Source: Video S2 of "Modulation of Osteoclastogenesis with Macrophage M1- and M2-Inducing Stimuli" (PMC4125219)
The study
The authors culture RAW 264.7 mouse macrophages with RANKL, which drives osteoclast formation, and add macrophage-activating stimuli (LPS/IFNγ or IL-4) from day 1. They compare the multinucleated giant cells present on day 4 and use cytoskeletal drugs to ask what sets their shape.

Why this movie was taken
It belongs to the drug tests on cells given RANKL plus LPS/IFNγ. On day 4 these received blebbistatin (50 µM), an inhibitor of the motor protein myosin II. Exactly when the drug was added relative to the first frame is not stated. There is one greyscale panel. The caption says time-lapse epifluorescence imaging, but the frames look like transmitted light with a relief effect, and no fluorescent marker is named. Live imaging was at 37°C and 5% CO2, one image every 4 min for about 21 h; the printed clock runs from 00:00:00 to 20:56:15. Frames may be duplicated in the file. Scale bar 50 µm.

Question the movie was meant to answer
What happens, if anything, to the shape of these giant cells and the arrangement of their contents while myosin II is inhibited?

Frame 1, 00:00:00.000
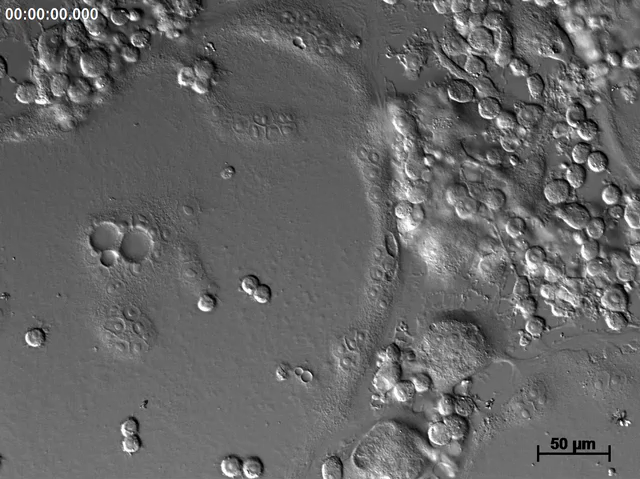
RAW 264.7 macrophages given RANKL fuse into multinucleated giant cells, and here LPS/IFNγ added from day 1 has pushed the same precursors toward inflammatory activation. An enormous giant cell, more than 250 µm across and running out of view, lies spread so thin that its surface is nearly smooth. Its nuclei sit in several separate groups, some in a granular band of cytoplasm along the curved margin, others in interior islands, one beside large, smooth-walled vacuoles. Such thin sheets could also hide a boundary between two giant cells. Beside it, unfused or small macrophages, mostly rounded and about 15 µm wide, crowd around thicker, domed, granular bodies that are probably less-spread giant cells; a few round cells rest on or under the sheet.

In adherent cells generally, actin polymerization and adhesions (podosomes in osteoclasts) hold the edge out, while myosin II pulls on actin to generate cortical tension, retract edges and help position nuclei and organelles. Blebbistatin blocks that pull, so the experiment asks whether contractility sets the giant cell's outline and keeps its contents grouped. At clock zero the cell is fully spread, its contents clustered, with no obvious collapse. Because the time of drug addition is unknown, this may not be an untreated baseline.

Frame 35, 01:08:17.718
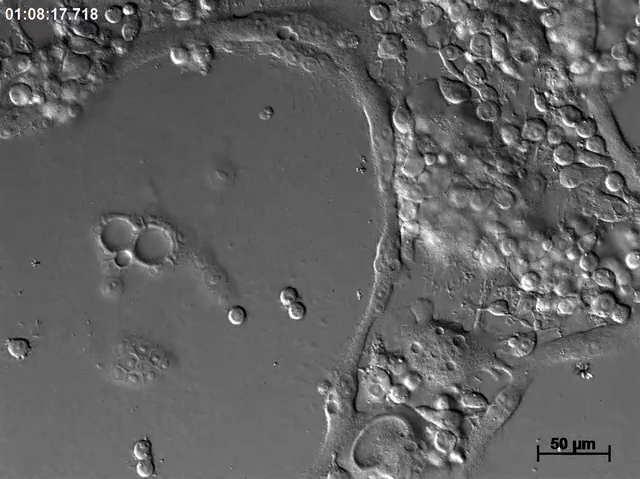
The giant cell is redistributing its contents outward while keeping its outline nearly fixed. The granular band along its margin condenses into a narrow, thick, sharp-edged ridge within about 25 min; the upper island of nuclei then moves faster after about 30 min and joins it by 68 min. A lone nucleus also moves outward, as do several round cells on or under the sheet, in diverging directions, so stage drift alone cannot explain this. The lower nuclear island slides about 25 µm the opposite way from the upper one, whereas the vacuoles shift less than 10 µm. Both lose their granular halo, so the middle is probably very thin cytoplasm rather than bare substrate. The giant cell beside it likewise gathers its nuclei into its edge, so the response is shared.

This clearing need not come from the drug. In the same study's movie of an untreated giant cell, scattered nuclear islands also gather into a thick granular rim around a clear central disk. Blebbistatin at least does not stop the process, so microtubule motors or peripheral actin, rather than myosin II, may carry contents outward; that is a guess. Nearby, a domed body flattens and some small macrophages extend thin processes, as expected when cortical tension falls.

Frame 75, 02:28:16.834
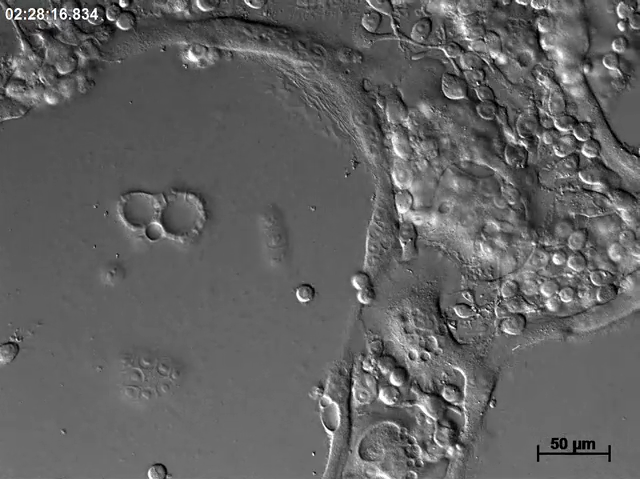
The giant cell keeps clearing its interior into its margin while its outer contour changes little. The lone nucleus reaches the ridge by about 2:00. A granular strand beside the vacuoles shortens into an island with its own nucleus and drifts outward, and a pair of round cells reaches the edge by about 2:16. The vacuoles set off too, moving about 27 µm the same way at a rising speed, while the lower nuclei creep about 12 µm in the other direction, still grouped and clearer as their granular cover thins. Next door, a star-shaped particle is carried to that giant cell's ridge, so whatever drives the outward movement also moves objects on or under the sheet.

After about 1:36 the upper ridge broadens inward as a streaked, fibrous band, possibly cytoplasm relaxing from a bulged ridge or actin bundles being reorganized. Between the two sheets, a multinucleated body pushes a smooth front roughly 25 µm into the neighbouring cell cluster between about 1:28 and 2:28, and a cluster of rounded profiles, probably nuclei mixed with small vacuoles, follows. Protrusion therefore continues despite the drug, consistent with actin polymerization needing no myosin II. Fusion is not evident.

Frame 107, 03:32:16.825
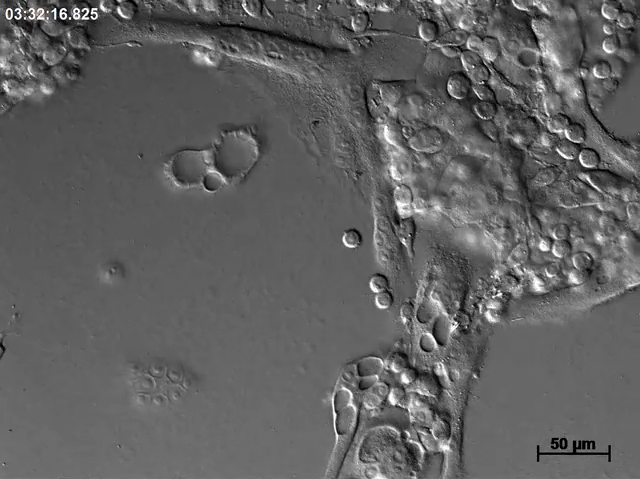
The giant cell now carries even its most central contents outward. The granular nuclear island reaches the inner fringe of the margin by about 3:20, and the large vacuoles, already drifting, travel about 50 µm the same way, accelerating from roughly 30–45 µm/h to nearly 80 µm/h. The lower nuclear group moves only about 10 µm, and in the opposite direction, so the contents are not swept one way together. The vacuoles stay clustered throughout, which suggests that they are linked and carried as one unit. Even at its fastest the cluster is far slower than a motor running freely along a microtubule, so bulk flow or a loaded pull is probably involved.

The margin is remodelling too. Its upper arc straightens while the fibrous band spreads inward, and a smooth, straight-edged lamella appears beyond the ridge's corner after about 3:00. The neck between the two sheets narrows.

In the multinucleated body there, smooth-walled compartments swell and become fewer and larger, probably vacuoles merging or taking up fluid. Similar vacuoles enlarge at the giant cell's lower margin, perhaps in neighbours, from drug effect or inflammatory activation.

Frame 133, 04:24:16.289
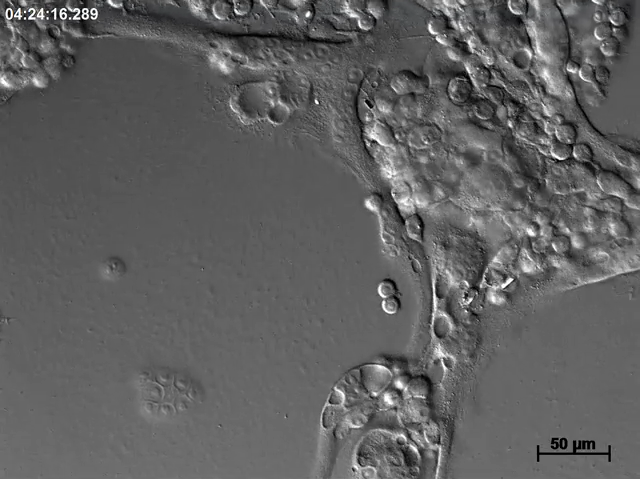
The giant cell finishes moving its vacuoles into the margin. The cluster travels about 55–60 µm as one unit, mostly before about 4:00, then slows and docks by about 4:16, where granular cytoplasm partly obscures one vacuole. This stop suggests that the thick margin resists further movement, so the margin is probably a mechanical barrier or the end of the transport path. A nearby round cell reaches the edge by about 3:52. The lower nuclei drift only several micrometres and stay grouped, so some positioning persists under the drug, perhaps through microtubules or attachment to the substrate.

The upper ridge's nuclei become more distinct as its cytoplasm appears to flatten, while the neighbouring domed body loses its sharp central contour and rounds its corner against the giant cell. The neck narrows to a smooth concave border and its vacuoles become smaller, whereas one in the lower neighbour enlarges. That border could reflect pressure from the spreading giant sheet or residual tension; fusion remains unproven.

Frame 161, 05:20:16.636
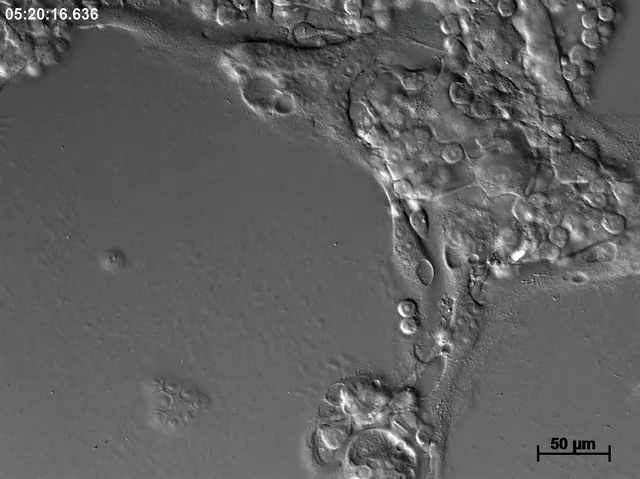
The giant cell has almost finished emptying its centre, and its margin now packs and flattens what has arrived. The docked vacuoles advance only a few micrometres while granular cytoplasm covers more of the cluster, and the tail of the margin draws in to form a compact nuclear body. This supports a resisting rim. The lower nuclei creep about 10 µm, still grouped, so they are held loosely rather than fixed.

Vacuoles nearby turn over quickly. One in the neck and a large one in the lower neighbour both vanish between 4:32 and 4:40, with neighbouring cytoplasm closing in. The lower neighbour then swells others by about 5:12, and some shrink again. Loss within 8 min suggests emptying or rupture, with refilling by fluid uptake; merging alone would leave a larger vacuole.

The sharp ridge along the neck fades as nuclei beside it become distinct, and the domed body flattens, exposing its internal borders. Reduced cortical tension probably lets both spread. The faded boundary could mean thinning or overlap; fusion remains unproven.

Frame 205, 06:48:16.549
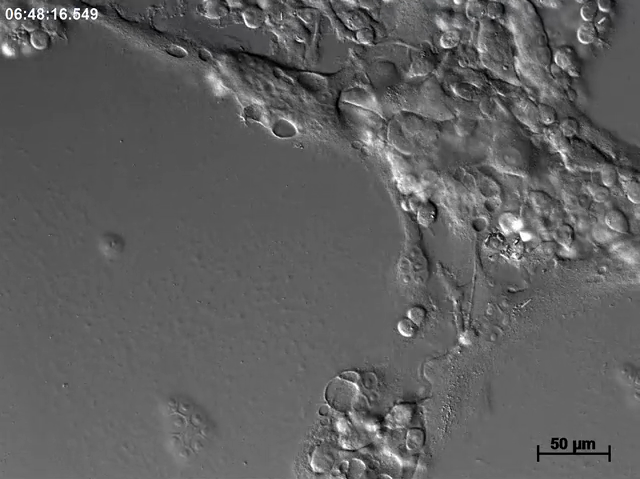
The giant cell's loaded margin now shifts back toward its interior. Its outer border bows inward by nearly 20 µm beside the docked vacuoles, mostly after about 6:04, and the vacuoles move with it by a similar distance. This weakens my reading of docking as the end of the transport path; the whole rim is probably being pushed by spreading neighbours or losing anchorage. One vacuole shrinks markedly after 6:32. The lower nuclei drift 15–20 µm as a group, away from that rim, while the lone round body moves the other way, so no single pull explains both.

In the neck, one vacuole swells, then it and its neighbour collapse together between 6:16 and 6:20, briefly leaving wrinkled outlines, and are gone by 6:24. Loss of two large compartments within minutes fits sudden emptying or rupture better than gradual shrinkage. A cluster of nuclei becomes clear there as cytoplasm thins, and below it only a thin, wavy border separates the sheets: closer contact, not proven fusion. Nearby, cells gather needle-like particles into a compact cluster, possibly engulfed blebbistatin crystals, since the drug precipitates over hours above about 10 µM (PMC4886532).

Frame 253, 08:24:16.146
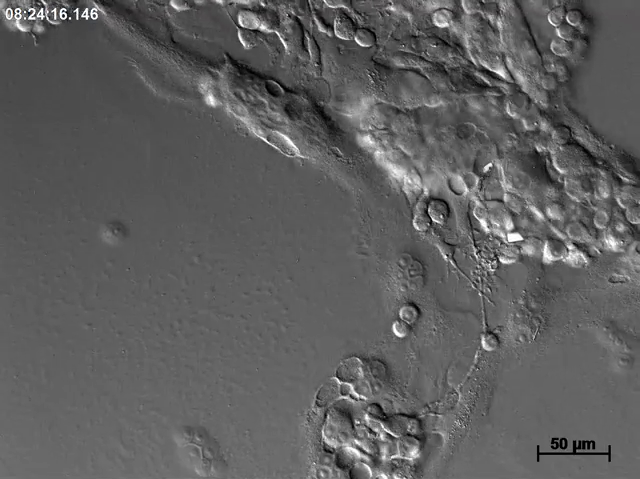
The giant cell's crowded margin keeps yielding inward while its border softens along the neck. Its outer contour beside the vacuoles bows in further, mostly after about 7:20, as smooth cytoplasm of the neighbouring body occupies the space. The packed cytoplasm becomes a compact spindle and the lowest vacuole flattens along its inner edge, so neighbour pressure now seems likelier than simple loss of anchorage, though residual tension could align it too. A thin, wavy veil also spreads inward from the upper margin, possibly a lamella of this cell or one crossing it.

Beside the neck nuclei, the ridge sharpens briefly near 7:20, then relaxes into a broad, thin fringe. A beaded border still separates the lower sheets, so fusion remains unproven. The lower nuclei drift about 18 µm farther, remaining grouped.

Next to the paired round cells, a smooth-walled vacuole swells from about 7:08 to nearly 20 µm long by 7:36, squeezing one of them, and is gone by 7:40, when that cell is round again. This is another sudden emptying, with loss within 4 min. The particle cluster splits, one part travelling up into the cell mass; an angular plate beside it strengthens the crystal guess.

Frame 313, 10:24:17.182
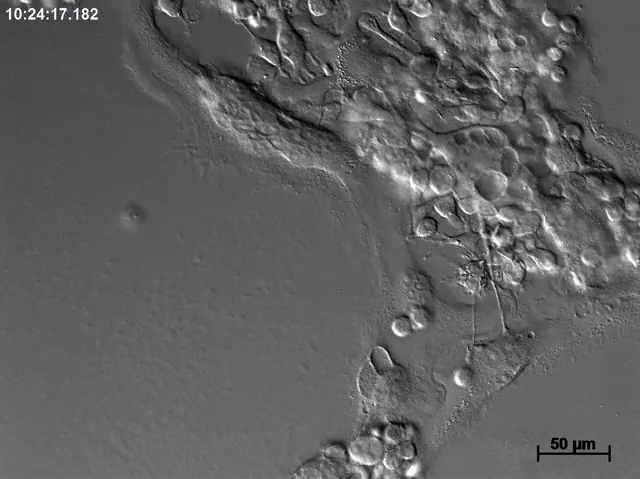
The giant cell stays spread but reorganizes its loaded rim: the packed nuclei extend along it toward the neck, becoming individually clearer, while a wavy lamella broadens on their inner side. The docked vacuoles become indistinguishable by 10:24, through emptying or being covered. Beyond the upper rim, the neighbouring macrophages and rim separate, opening a smooth gap, probably bare substrate, so neighbour pressure cannot explain the whole outline. The lower nuclei leave view by 9:24, whereas the lone body drifts nearly 20 µm marginward.

The adjacent sheet moves its remaining nuclei into its border, where a triangular nuclear body forms after about 9:24. Straight processes reach its corner, suggesting anchorage or tension despite the drug. The round cell on the strand elongates, leaves the strand and rounds again by 9:44.

In the flattening cell mass, internal borders emerge and a vacuole swells from about 9:24. Bright particles travel roughly 40 µm down toward the existing particle cluster, consistent with macrophages gathering drug crystals.

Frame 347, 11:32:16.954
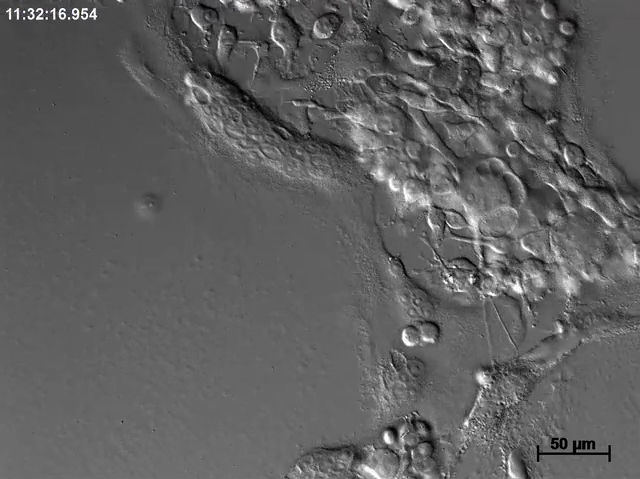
The giant cell keeps its outline while its rim compacts: the packed nuclei settle into a dense, cobbled spindle, and the wavy lamella inside them smooths into a granular fringe. Its upper lamella thins, leaving a narrow strip. Macrophages now occupy the gap beyond the upper rim.

The adjacent sheet changes more. From about 10:48 its triangular nuclear body lengthens and turns granular, and by 11:32 it has become a branched body with taut, arched sides, still held by straight processes. Such arcs suggest tension between anchorage points, from residual myosin activity or passive elasticity. Whether the smooth area beside it is still thin cytoplasm or now bare substrate is unclear, so retraction is possible.

Within the cell mass, a vacuolated cell rounds its contour as its vacuoles become peripheral. The large round vacuole flattens against the lower edge after about 11:00, and the side one lengthens into a crescent, perhaps compressed by the central contents. Below, a smooth border spreads toward the giant cell from about 11:12, and the particle cluster spreads out.

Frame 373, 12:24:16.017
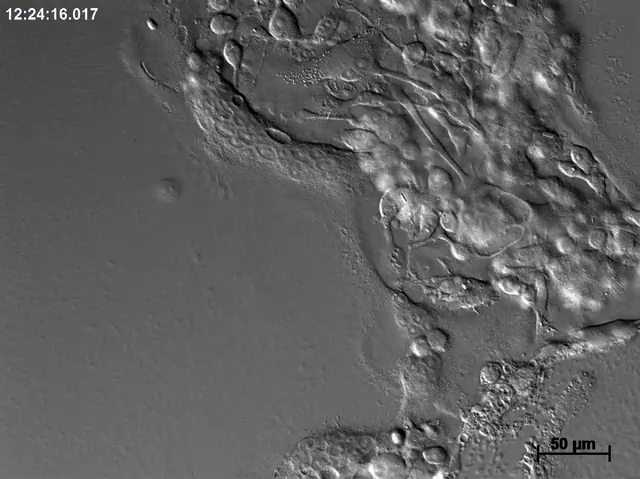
The adjacent sheet's branched nuclear body deteriorates before its anchors go. It turns coarse and cobbled by about 11:36–11:40, while two straight processes from the cell mass still reach toward it; one is gone by 11:44 and the other fades to a stub by 11:52. A separate granular patch appears beside the body from about 11:40, and scattered particles lie on the smooth area around it. This order makes degeneration of the sheet a likelier start than release of tension, although both could follow from lost adhesion. Drug toxicity and inflammatory activation are possible causes that this movie cannot separate.

The giant cell remains spread. Its dense rim flattens again, making the nuclei more distinct, while a streaked fringe spreads on its inner side after about 11:52. The lone body drifts nearly 20 µm farther marginward. Outside, some macrophages thin into spindles along the rim.

In the cell mass, the particle cluster becomes enclosed by a spindle-shaped outline, strengthening the case for uptake, and a neighbouring rounded body comes to show a needle, on or inside it. The vacuolated cell's lower vacuole narrows to a marginal sliver, consistent with compression or emptying.

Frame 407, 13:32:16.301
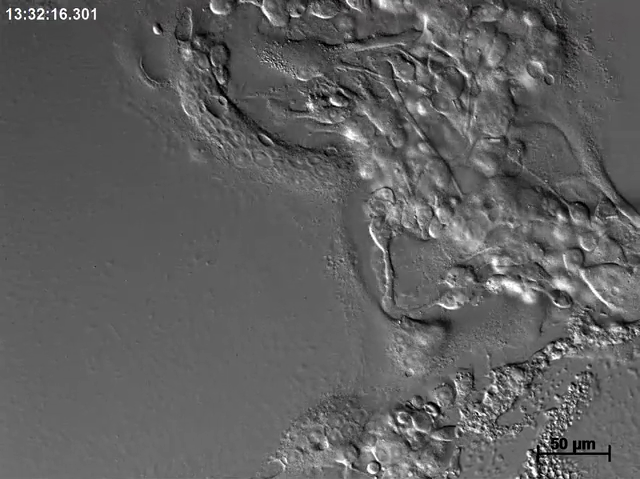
The giant cell keeps its outline while its remaining interior cargo reaches the rim: the lone body travels nearly 30 µm outward, meets the nuclear margin by about 13:12, then becomes hard to distinguish. Outward transport is therefore still working late in the movie, and the rim's nuclei remain individually clear in thin cytoplasm.

In the cell mass, the vacuolated cell loses its sharp contour after about 12:48 as its vacuoles narrow, consistent with flattening. The cell bearing a process lengthens it toward the giant cell's border; by 13:12 it forms a straight strand meeting a sideways process at an L-shaped corner. Meanwhile the particle-bearing spindle draws back, opening a smooth area. Straight strands again suggest residual or passive tension. A thin sheet with an arched border appears at the mass's outer side.

The paired round cells blend into a granular mound, perhaps by spreading; fusion remains unproven. The adjacent sheet's granular body turns coarser and links with the now-cobbled ridge, either by spreading contents or early deterioration.

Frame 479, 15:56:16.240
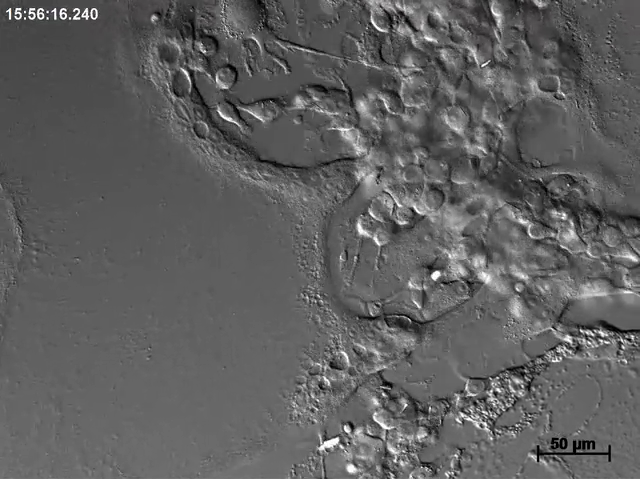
The giant cell remains broad while its contents spread along the neck. Its rim nuclei become less distinct as granular cytoplasm forms a continuous band with the lower granular mass by 15:56. The neck edge shifts roughly 15 µm inward. On the opposite side a granular arc enters from about 15:00, bulging toward the interior; its origin, in this cell or an overlapping one, cannot be told yet.

The cell forming the L-shaped strand releases its corner by 13:56 and retracts into a cluster of round cells by 14:20; the border then relaxes into a smooth arc. This supports tension in that strand, but retraction under blebbistatin could use residual myosin or elastic recoil.

The adjacent sheet's outer cobbled branch bursts. It is intact at 14:20, breaks up by 14:24, and at 14:28 only a smooth swollen dome stands in its place, which flattens by 14:32 to a thin ring-shaped outline. Such swelling and collapse within about 10 min looks like rupture of dying cytoplasm rather than retraction, though without a viability dye that is inference. Meanwhile lobed lamellae cross the smooth gap toward the remaining ridge, so protrusion persists nearby. Bright rods and plates become conspicuous among these cells, probably drug crystals, some seemingly inside them.

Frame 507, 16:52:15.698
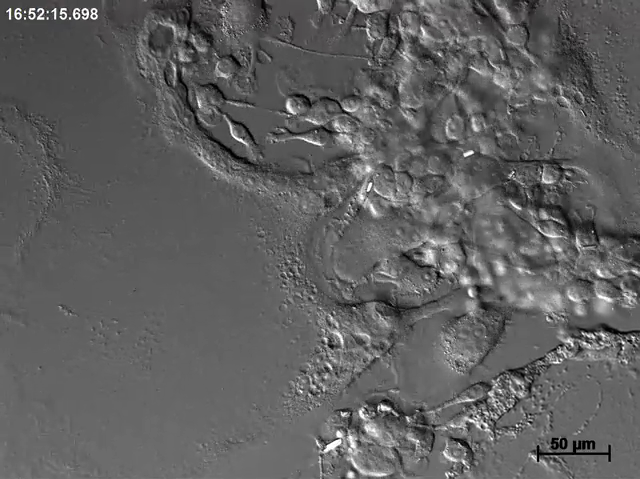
The giant cell remains thinly spread while a thick granular arc moves across its far side. The arc travels roughly 25 µm inward, mostly before about 16:40, keeping its bulge toward the interior; smooth sheet extends inward of it, and the area it leaves behind also looks smooth, so it is not clearly the cell's own edge. It could be a neighbour's lamella overlapping or a fold of thicker cytoplasm moving within the sheet. At the neck, the border and its strip of nuclei shift about 10–15 µm inward, and the lower nuclei become distinct again as their cytoplasm appears to thin.

A granular body with visible nuclei emerges from the cell mass and crosses the smooth gap, its trailing edge advancing about 30–40 µm. It leaves a border with short spikes, probably retraction fibres. Whole-body migration thus continues, either without full myosin II activity or using a residual part of it.

The adjacent sheet's remaining ridge narrows into a strand as the cluster beside it compacts, opening space between them; spindle cells bridge it. Rod-like crystals keep shifting among the macrophages, consistent with handling by cells.

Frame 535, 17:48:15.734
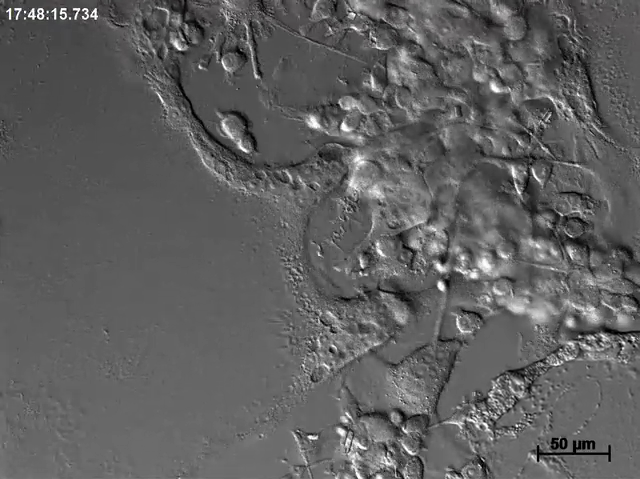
The giant cell stays broadly spread while its cargo-rich margin compacts again: the lower granular mass draws into a triangular body with a straight outer edge, and the upper rim becomes a narrower, beaded ridge. The far-side arc breaks into a granular patch and a thin line, falls back outward by 17:04, wavers, and has all but left view by 17:36, leaving continuous smooth sheet. Such a rapid return fits an overlapping lamella or a transient fold of cytoplasm better than lasting retraction of this cell's border.

Across the gap, the nucleated granular body travels roughly 40 µm farther behind a broad, smooth lamella. Its rear becomes concave by 17:12, and from 17:20 a lengthening strand links it to the cell mass. This looks like migration against a persistent attachment, with actin-driven protrusion in front and residual contractility or passive tension behind.

Nearby, chained macrophages withdraw into the mass by 17:12, while spindle cells along the rim stay elongated until 17:36, then shorten into one compact clump by 17:48. Cell shortening therefore also persists under blebbistatin, though lost adhesion and elastic recoil could explain it.

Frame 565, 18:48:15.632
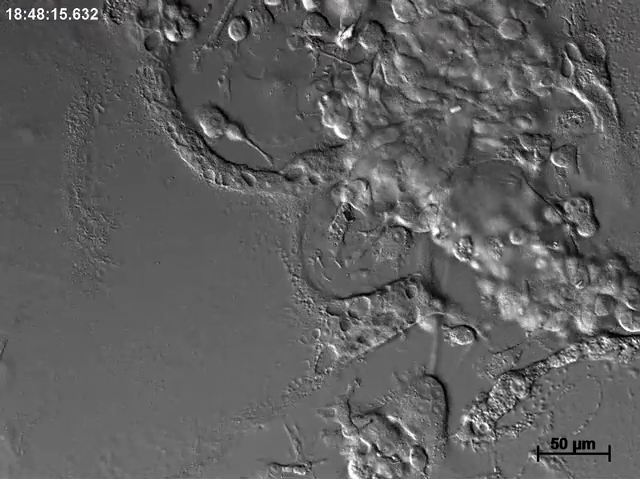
The tethered cell keeps moving away from the cell mass without breaking free. By about 18:28 its sharp rear corner rounds as a thin strand to a neighbouring round cell fades, and by 18:40 the concave rear has become a smooth dome. The rear then withdraws about 15 µm by 18:48 at a steady crawl, while the main strand still reaches it, fainter, and a thin fibre still joins its side to the adjacent sheet's ridge. A slow, even advance with attachments in place looks like continued migration rather than recoil, so it does not show how much tension the strand carries.

The giant cell stays spread, its rim nuclei again clear and its lower triangular body straightening along the neck as the cell mass draws back and opens a gap. From 18:16 the far-side granular arc returns and travels about 35 µm inward, now with smooth sheet on both sides. It may be a wave of thicker cytoplasm or cargo moving within the giant cell, though an overlapping cell remains possible.

On the rim, the compact macrophage clump regrows a process about 25 µm long by 18:48, so its shortening was reversible rather than terminal detachment.

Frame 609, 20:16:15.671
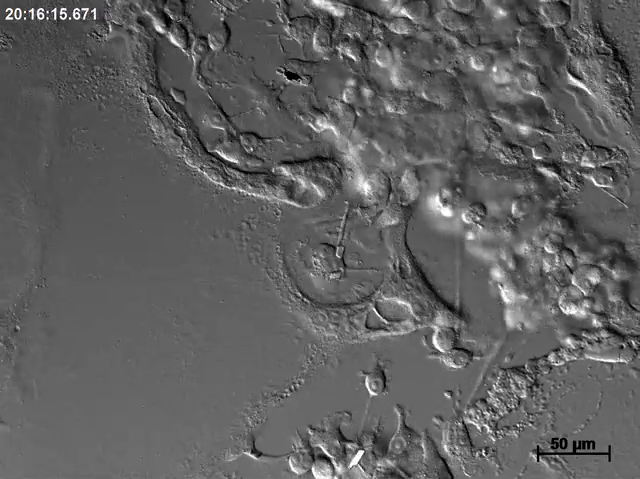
The giant cell's lower margin is redrawn around its attachments as its compartments coarsen. As the cell mass retreats, the nucleus-bearing triangular body draws out an arm toward it, and from 19:04 the free edge forms a smooth, taut arc, with a straight strand spanning the gap. This again fits tension between anchors, active or elastic. Several rounded profiles inside give way to fewer, larger, angular ones, so some that I called nuclei were probably vacuoles, merging or swelling.

The far-side granular arc continues inward roughly another 20 µm until about 19:04, then breaks up; its upper part blends into the granular fringe of the upper rim by about 19:20. A fresh, smoother line appears behind it from 19:12, and the lower part of that line drifts back outward. Granules joining the rim suggest cargo travelling within the giant cell, which would extend the outward clearing late into the movie; overlap by another cell is not excluded. The upper rim keeps clear nuclei until about 19:44, then compacts into a smooth-ridged band with a blunt end near the neck.

The rounded sheet at the neck spreads toward the giant cell, while rods lengthen or align near its centre, probably drug crystals. Below, a small macrophage extends branched processes, then rounds by 20:16. The sheet persists.

